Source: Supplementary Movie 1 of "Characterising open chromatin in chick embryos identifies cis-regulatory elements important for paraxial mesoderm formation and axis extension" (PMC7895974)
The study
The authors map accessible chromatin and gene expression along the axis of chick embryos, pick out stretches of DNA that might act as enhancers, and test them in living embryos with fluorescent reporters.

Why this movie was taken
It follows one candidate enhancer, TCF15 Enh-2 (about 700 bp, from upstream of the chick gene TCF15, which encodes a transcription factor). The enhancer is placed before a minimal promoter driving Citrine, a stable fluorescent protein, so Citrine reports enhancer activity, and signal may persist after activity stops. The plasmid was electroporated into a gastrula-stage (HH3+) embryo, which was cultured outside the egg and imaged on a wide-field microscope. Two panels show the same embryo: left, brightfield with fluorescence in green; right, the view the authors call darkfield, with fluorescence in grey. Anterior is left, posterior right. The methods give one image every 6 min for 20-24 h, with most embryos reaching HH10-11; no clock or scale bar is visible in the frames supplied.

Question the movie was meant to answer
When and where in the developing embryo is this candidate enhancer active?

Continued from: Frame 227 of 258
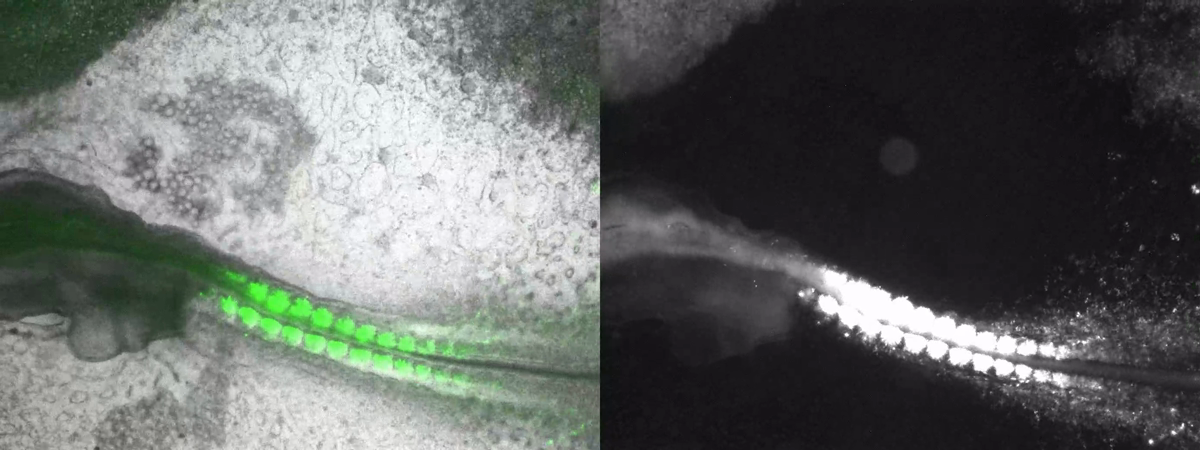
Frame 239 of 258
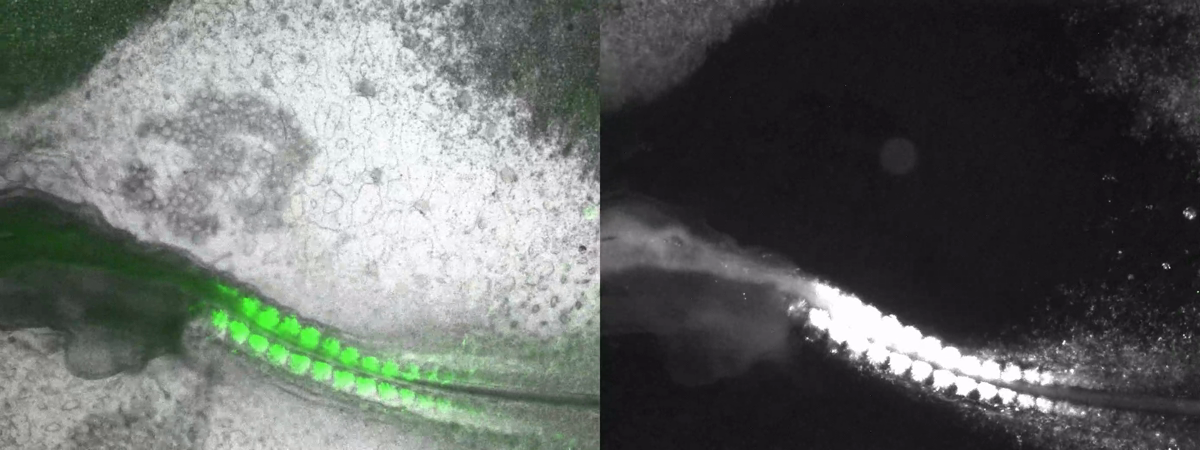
The paraxial mesoderm continues segmenting and probably adds just under one somite pair. Over roughly 72 minutes, the small blocks at the posterior end of the row become more distinct as existing somites move anteriorly by about half a block or more, leaving about eleven or twelve per side. The newest blocks are still narrow and dimmer than the older, saturated ones, as expected while their cells gather and become epithelial. The trunk also bends and slides sideways, so most of the displacement is whole-tissue movement.

Citrine-bearing fan cells keep flanking the posterior strips, so the row's posterior end stays nearly in place and recruitment has not visibly run out. The midline posterior to the somites remains dark. Anteriorly, the glow bridging the two rows increases gradually and smoothly without new cell-like points, favouring scatter from accumulated Citrine over neural or notochord activity; it cannot show whether Enh-2 is still active in the oldest somites. The probable heart lobe changes little and still lacks convincing reporter.

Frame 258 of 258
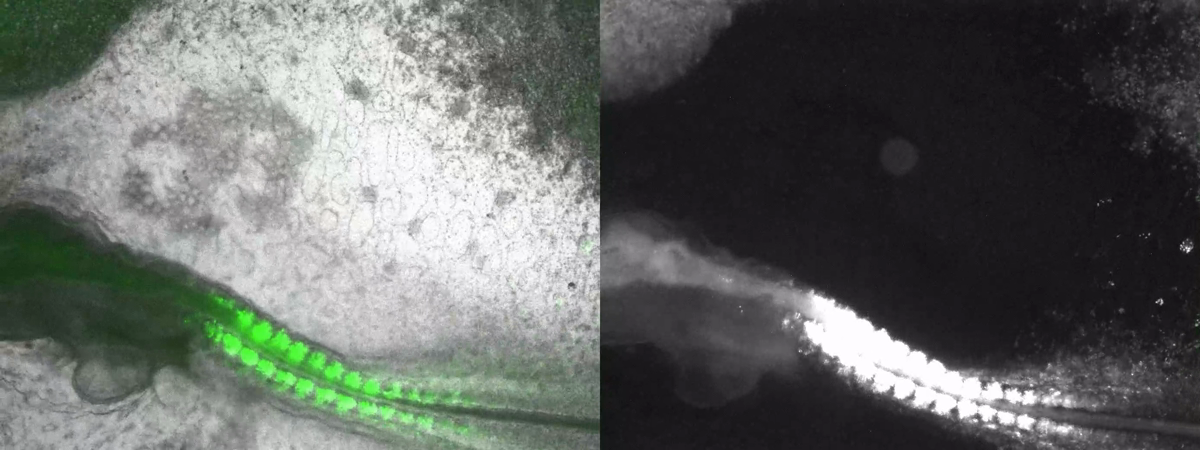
The paraxial mesoderm adds one or two more somite pairs over nearly two hours, ending with about thirteen or fourteen bright blocks per side, which corresponds to HH11 and the upper end of what was expected. Existing somites keep their spacing while the trunk bends sideways, and small Citrine clusters at the posterior end of each row become more separate. These newest blocks are narrower and patchier than older ones. On the side still in view, the flanking fan loses many of its distinct bright points and becomes a dimmer, smoother haze; on the other side the trunk has carried it largely out of the field. Labelled recruits may therefore be dwindling, through uneven uptake or plasmid dilution as cells divide; shorter Citrine accumulation or cells leaving the focal plane could also contribute.

The probable heart lobe gains a rounder, sharper outline, consistent with continued looping, but still lacks cell-like reporter.

Overall, Enh-2 activity appears before somites form, first in scattered cells beside the node and converging on the streak, then in probable ingressed mesoderm, and its reporter marks paraxial mesoderm through segmentation. Signal stays low in the heart, posterior midline and most of the head, apart from a few one-sided neural points. Stable Citrine leaves open when, or whether, the enhancer switches off in older somites.

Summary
Chick paraxial mesoderm forms when epiblast cells ingress through the primitive streak, move toward the axis and segment from anterior to posterior. Enh-2 makes those cells report their state with Citrine. Taking 6 min per frame, the gastrulating embryo showed its first faint points at about 1.5 h. By 4 h, labelled cells lay beside the node, and a second group had converged on the streak, probably epiblast about to ingress. Both sides of the midline were labelled by about 7 h, as the head fold rose. Dim, punctate fans of probable ingressed mesoderm spread away from the streak until about 9.5 h, then turned and closed on the axis, tapering into two bright strips beside the closing neural folds. Brightfield clefts show segmentation starting at about 9 h. Somites then separated at roughly one pair per 80 min, with about six bright blocks per side at 16 h, ten at 21.5 h and thirteen or fourteen at nearly 26 h. Meanwhile the fans thinned, and from about 20 h a probable heart lobe bulged without cell-like reporter.

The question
The movie answers "where" fairly clearly and "when" only partly. Enh-2 reporter marks cells near the node and streak, then probable ingressed mesoderm, and most strongly presomitic mesoderm and somites on both sides. The first specks appear by frame 17 and are convincing by frame 43; frames 76 and 109 show fans and strips, the latter as the first clefts form; frames 128 to 258 show labelled somites. Activity therefore begins about 7 h or more before the first somite; true onset precedes visible Citrine by an unknown maturation delay. The older somites never dim in the overlay, but stable Citrine would hide a shutdown. Low signal in head, heart and posterior midline suggests specificity, but without a ubiquitous co-electroporated marker, poor plasmid uptake there cannot be excluded. In the companion movie, a MEOX1 enhancer lights cells beside the node and then somites, with no visible streak group, broad fans or midline file. That argues that Enh-2 itself drives the earlier, wider pattern rather than a leaky vector, though it is one embryo and uptake may differ. Its head shows the same smooth glow, which is therefore probably background.

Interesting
Citrine rises sharply where the fans meet the strips (frame 109). Enh-2 may be boosted as mesoderm matures, although packing and longer accumulation also brighten tissue, and some fan cells may be lateral plate precursors that never join the strips: in other chick embryos it is these that migrate out and then converge (PMC2435575). The step is certain; its cause is not. A destabilized reporter, normalized per cell to a constitutive marker and tracked in depth, would separate these.

The first anterior cells draw out into a one-sided file in the midline groove (frames 76 to 109) and, after the folds close, probably reappear as points along the same side of the head's neural tube (frame 142 on). This could reflect brief activity in neural or axial precursors, or leaky expression. I have low confidence in their identity; sections stained for SOX2 and Brachyury, with an enhancerless control plasmid, would test it.

The fan and newest somites become sparser late on (frame 258). Plasmid dilution, cells leaving focus, or different enhancer use in later-ingressing mesoderm could explain this. I am moderately sure of the thinning, which can be judged on one side only, and favour dilution only tentatively. A constitutive marker on the same plasmid, or a genomically integrated reporter, would tell these apart.

